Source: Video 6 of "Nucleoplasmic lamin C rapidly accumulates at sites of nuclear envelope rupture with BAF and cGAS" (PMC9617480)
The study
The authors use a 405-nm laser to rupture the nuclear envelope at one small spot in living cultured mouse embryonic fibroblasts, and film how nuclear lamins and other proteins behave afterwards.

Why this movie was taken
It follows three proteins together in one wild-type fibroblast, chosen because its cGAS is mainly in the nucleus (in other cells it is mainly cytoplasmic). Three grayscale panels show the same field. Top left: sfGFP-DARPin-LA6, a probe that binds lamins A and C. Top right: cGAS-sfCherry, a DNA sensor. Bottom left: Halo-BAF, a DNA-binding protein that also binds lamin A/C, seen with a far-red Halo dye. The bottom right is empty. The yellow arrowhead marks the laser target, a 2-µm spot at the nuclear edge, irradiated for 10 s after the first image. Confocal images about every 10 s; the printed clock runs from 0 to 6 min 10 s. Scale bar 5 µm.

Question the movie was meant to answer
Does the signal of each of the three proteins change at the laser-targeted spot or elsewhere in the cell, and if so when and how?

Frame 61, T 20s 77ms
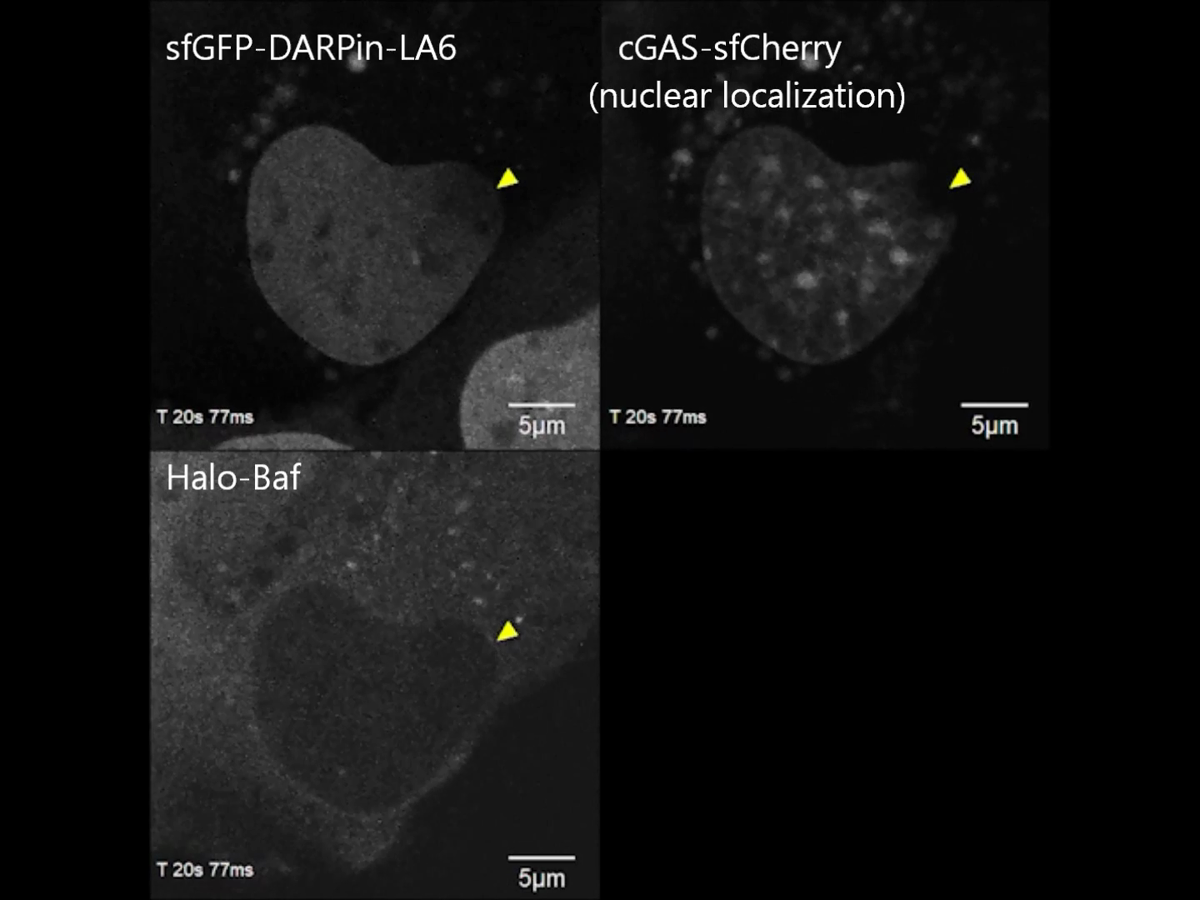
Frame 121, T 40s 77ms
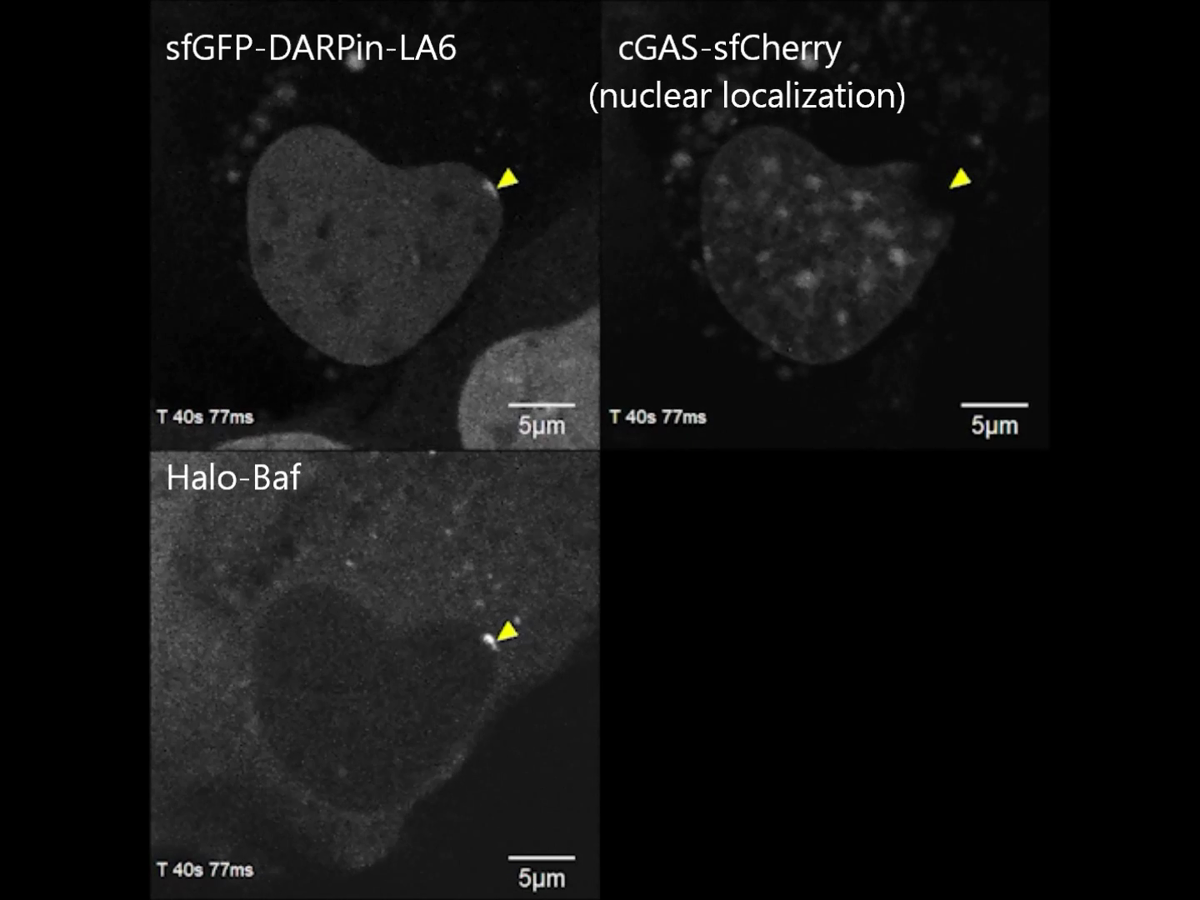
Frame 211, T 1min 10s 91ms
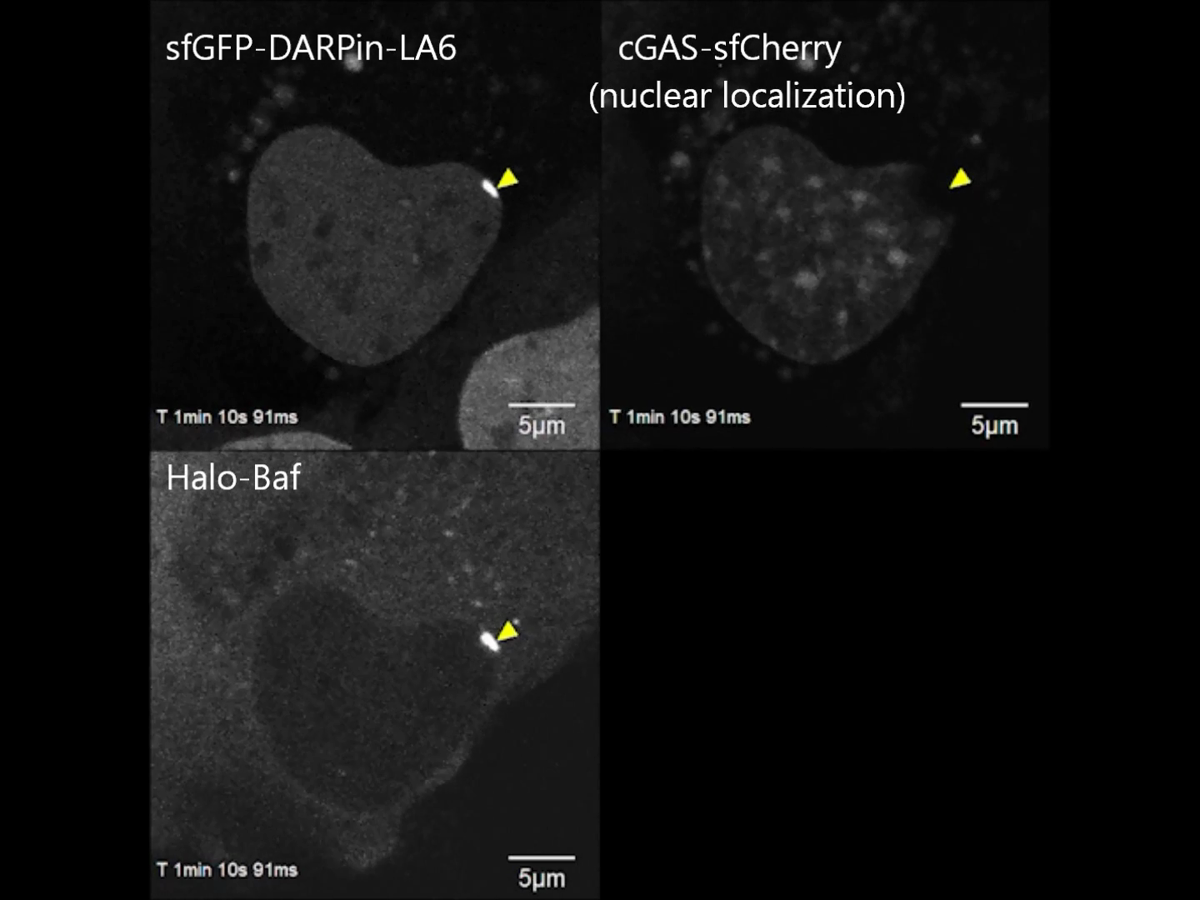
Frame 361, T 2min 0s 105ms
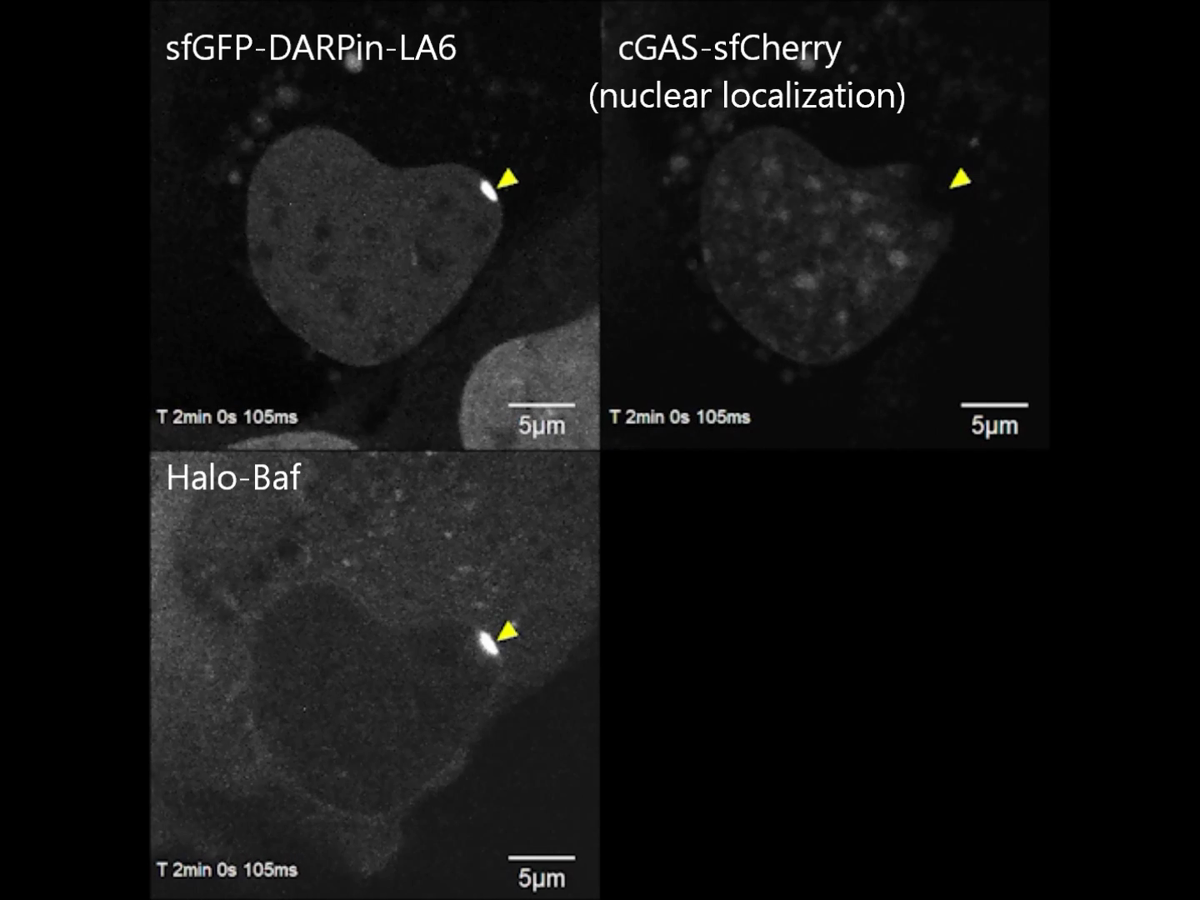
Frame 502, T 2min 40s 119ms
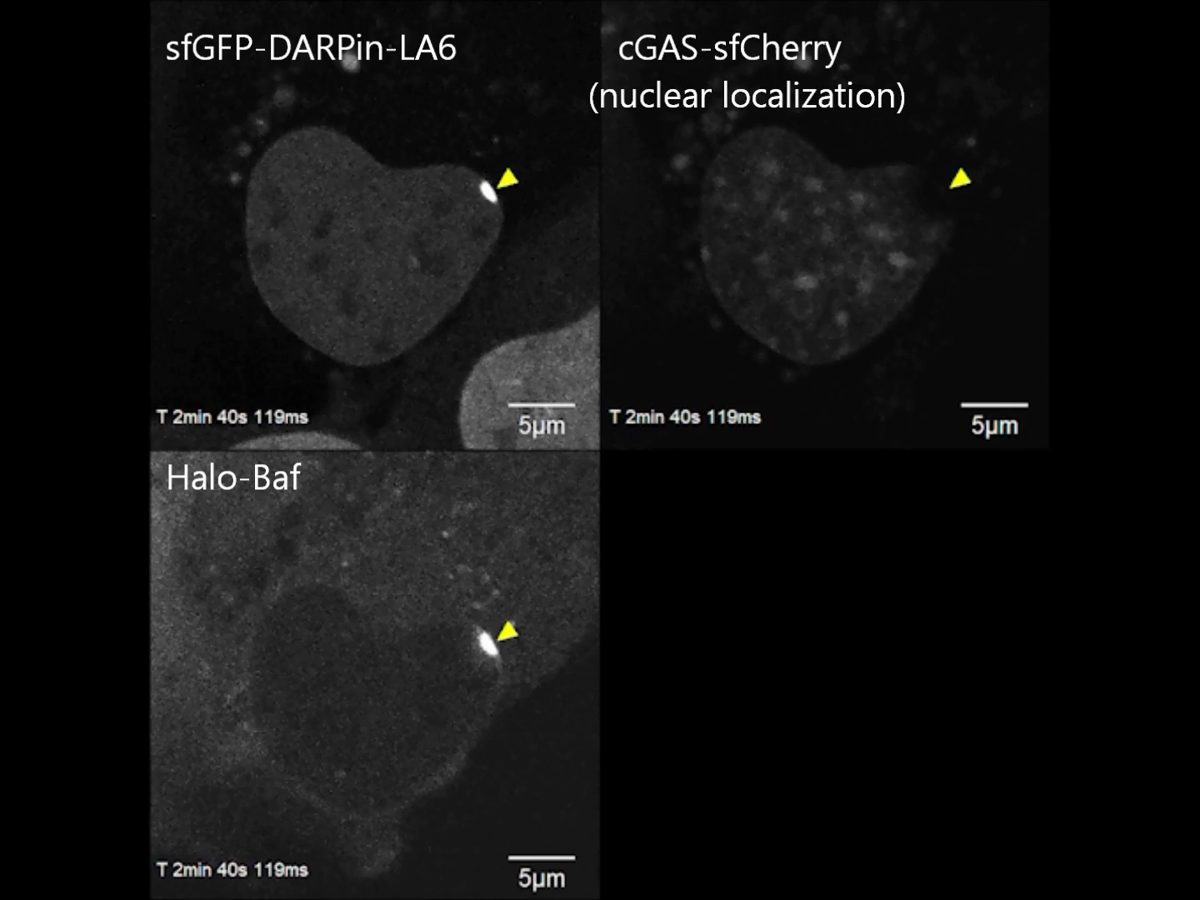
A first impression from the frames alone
A nuclear-cGAS cell forms an intense BAF and lamin A/C patch with no detectable cGAS at the rupture. Seen in the frames: BAF and the lamin A/C probe build bright matching bars from 30 s, while cGAS at the same spot stays below its starting level to 6 min 10 s and its foci elsewhere keep their places. Established knowledge: cGAS binds DNA, and nuclear cGAS is held tightly on chromatin. Inference: DNA exposed enough to take up BAF does not draw in cGAS when the cell has little free cGAS, so the location of the cGAS pool may set whether a rupture is sensed. BAF competing with cGAS for DNA is an alternative. One cell cannot separate these, and bleached cGAS that remained in place would be invisible.

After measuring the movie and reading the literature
DNA sensor inside nucleus barely reaches rupture
In one filmed cell whose DNA sensor cGAS was already in the nucleus, a laser-made hole in the nuclear envelope gathered the repair proteins BAF and lamin A/C but almost no cGAS, as the source paper itself reports and explains.

What could not be tested: why cGAS stays away. No movie carries a cGAS tether mutant, BAF depletion with nuclear cGAS, or mechanical rupture with cGAS, and only one nuclear-cGAS cell is filmed.

A laser cut at the nuclear edge exposes DNA, and BAF and lamin A/C build a plug there. cGAS, which senses DNA, joins them in cells with cytoplasmic cGAS. Here cGAS is already nuclear.

In this cell (1 of 1) BAF and the lamin A/C probe form matching bars from about 30 s and rise 4.2- and 2.7-fold by 250 s. cGAS at the same place drops from 42.8 to the display floor (9.0) by 20 s and is 11.1 at 370 s. The same measure finds a real gain in Video 5, the one cytoplasmic-cGAS movie: 6.3 to 189 by 300 s (seen).

Two corrections apply. First, the drop is mainly laser bleaching: it spreads as a graded zone inside the nucleus. The lamin probe there partly refills by 50 s, 25.0 to 37.8 of an initial 52.2, while cGAS does not refill in six minutes. With the stable foci pattern (0.85 at 370 s) this points to bound cGAS. Second, 'no detectable cGAS' is too strong. A faint spot lies under the BAF bar from about 80-110 s, rising from 9.0 to 12.7 while its bleached surroundings fall from 9.8 to 9.3, about 12% of the starting signal. It follows the lamin probe pixel by pixel, so bleed-through is the likelier reading, although a neighbouring nucleus with bright probe gives almost none. Neither is proved.

The best explanation is that nuclear cGAS is held on chromatin and cannot move to the hole. BAF competition is less likely as main cause, since Video 5 has a strong BAF patch together with cGAS. A smaller rupture may contribute, because BAF and lamin gains are lower in nuclear-cGAS cells.

The paper already says this: no accumulation at all in nuclear-cGAS cells, n = 10 live cells, and FRAP showing little recovery. Its fixed-cell plot is less absolute: 2 of 8 nuclear-cGAS cells have sizeable cGAS, and several of 15 cytoplasmic-cGAS cells have little, so cGAS location shifts the average without deciding every cell. Tight nuclear tethering was known earlier (PMC6927687).

What is left is the faint spot in one cell, possibly optical. The finding scores low because it is reported and explained.

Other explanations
(1) Bleaching hides cGAS that stayed in place. The trough is mainly bleaching by the 405-nm laser (inference from the wide graded zone), so 'below starting level' does not mean protein loss. It does not explain the lack of new unbleached cGAS, and antibody staining, independent of the tag, is also lower on average in nuclear-cGAS cells. Near-certain contributor to the trough; about 0.05 as whole explanation.
(2) BAF outcompetes cGAS. Against: Video 5 has an equal or stronger BAF patch (250 units at 300 s, different display scaling possible) and still gains cGAS; in the paper BAF is higher in cytoplasmic-cGAS cells (Fig. S6 E). BAF depletion not tested. About 0.05.
(3) Smaller or faster-sealed rupture. For: BAF and DARPin gains are lower in nuclear-cGAS cells; patch masks 442 against 1081 px in the two movies. No leak marker here, so untested. About 0.1 as main cause, more as contributor.
(4) For the faint spot only: bleed-through or photoproduct. For: pixelwise match with saturated DARPin. Not for: DARPin at 80-120 in a neighbouring nucleus adds 0.005 units to the cGAS panel and at 120-200 only 0.02 (16 px), against 0.74 in the spot at 120-200; floor clipping and the spot's blur weaken this. Frame-to-frame changes do not correlate (r = -0.04). Video 2 shows no extra red at its bar (core 25-33 against shell 36-43) but cannot see 3 units. Undecided, about 0.55 bleed-through or photoproduct.

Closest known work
PMC9617480 (source; opened): same result, same cell type, same explanation, more cells and FRAP; the only thing left over is the faint late spot. PMC6927687 (opened at passages): endogenous cGAS is mainly nuclear and tightly tethered, resisting salt extraction; no rupture experiment in the passages read. PMC9894866 (opened at passages): ruptured micronuclei do not always recruit cGAS, depending on chromatin; different structure. PMC8909658 (opened at passages): laser rupture recruits A-type lamins via BAF, with predominantly cytoplasmic cGAS-mCherry as marker; no nuclear-cGAS comparison in passages read. PMC11445188 (opened at passages): laser rupture with cGAS-GFP and BAF. PMC13258145, PMC7064753 (abstracts only): BAF protects against cGAS-STING responses.

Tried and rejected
A first core mask included the yellow arrowhead; its values were discarded and redone. Fixed-window foci centroids measured nuclear drift and were replaced by registration. A bleed-through test on a bright sfGFP blob in Video 5 failed because text and cell signal overlap it. Video 2 was too bright in red to test bleed-through at 3 units. Video 3, captioned as cGAS-sfCherry, is labelled mEmerald-LC and NLS-sfCherry in the frames, so it cannot test mechanical rupture. The Video 5 mask was not drift-tracked; its nucleus moves about 20 px and DARPin there drops to 68 by 370 s, so only values to 300 s are used.

